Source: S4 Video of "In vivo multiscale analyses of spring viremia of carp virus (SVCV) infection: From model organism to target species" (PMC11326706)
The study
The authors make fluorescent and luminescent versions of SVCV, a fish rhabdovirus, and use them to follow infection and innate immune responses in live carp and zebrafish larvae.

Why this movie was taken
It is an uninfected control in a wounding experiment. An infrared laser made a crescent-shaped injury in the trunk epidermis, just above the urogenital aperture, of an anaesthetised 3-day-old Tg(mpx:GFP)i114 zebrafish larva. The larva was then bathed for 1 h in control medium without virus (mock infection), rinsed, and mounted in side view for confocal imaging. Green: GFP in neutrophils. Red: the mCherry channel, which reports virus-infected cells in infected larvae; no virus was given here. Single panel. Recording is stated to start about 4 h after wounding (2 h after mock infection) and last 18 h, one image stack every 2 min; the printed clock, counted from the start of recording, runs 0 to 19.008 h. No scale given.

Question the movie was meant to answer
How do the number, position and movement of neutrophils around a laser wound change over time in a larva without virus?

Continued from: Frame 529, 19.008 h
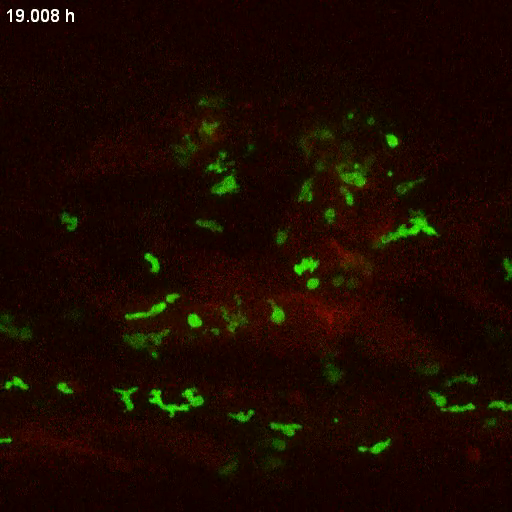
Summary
Damaged epidermis attracts neutrophils, which in other zebrafish wounds follow hydrogen peroxide, lipid and chemokine signals, then leave or die. Here recruitment has already occurred at 0 h, about 4 h after injury, with dense GFP-positive masses dorsally and chains on the ventral burn. Neutrophil coverage still rises by about a quarter, peaking near 3.5 to 4 h, as cells also fill the skin between the arms and a loose ventral row. Until about 7.6 h they crawl, pause, bunch and separate while the bend repeatedly fills and empties.

Loss begins at the dorsal mass nearer the bend (about 6 to 7.5 h), then spreads to the bend, sparse by 10.008 h, while a ventral crowd forms by 10.800 h and disperses by 14.760 h. Visitors return in bursts around 15.5 to 16.7 h, and some cells shrink or fragment. At 19.008 h fewer cells remain, but some still surround the burn. Retention and turnover thus coexist, probably because attraction fades unevenly; in tail wounds CXCL12/CXCR4 signalling helps retain neutrophils (PMC6684839). Resolution is partial here, whereas tail-fin wounds peaked near 6 h and had resolved by 24 h (PMC4661044).

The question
The movie answers largely. Numbers, judged by GFP-positive area, rise to a peak near 4 h, fall to just under half of it by about 15 h, then partly recover; abrupt brightening near 16.3 h inflates that recovery. Overlap, unequal imaging depth and unseen exits prevent exact counts. Position shifts from dense dorsal masses to dispersed cells between the arms and ventral to the burn, with a residual population at the wound. Movement is mixed: crawling cells come and go, as at 4.896 to 5.184 h and 6.588 to 6.660 h, while others park for hours. A second mock-infected larva from the study also loses its dorsal clusters, between about 3.6 and 7.2 h, so this thinning is not unique. These controls alone, without an unwounded one, cannot show what infection changes or which signals hold cells.

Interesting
First, a lobed neutrophil keeps one spot on the ventral arm from the start, and a dim triangular cell with the same thin process occupies it from 5.724 h to the end while others touch it and leave. I think one neutrophil flattened there, but a macrophage is possible; an mpeg1:mCherry macrophage reporter would test this.

Second, neutrophils cluster and scatter within minutes ventral to the burn (6.696 to 6.768 h). Tail wounds also show transient clusters lasting under an hour (PMC8298094). These cells may briefly attract one another without a local injury, or crowd along a tissue track. The clustering is clear, its cause is not. Blocking leukotriene B4 signalling and labelling vessels would separate these ideas.

Third, parking ends in different ways. A rod beyond the bend branches by 6.192 h and creeps by 6.444 h, whereas the bend's round cell, present from the start, shrinks and dims from about 16.5 h; another round cell on the ventral arm stays for the whole movie. Adhesion may set dwell time, and death may end it. I am confident of the persistence, less of the death; photoconverting single neutrophils, with a death reporter, would settle their fate.

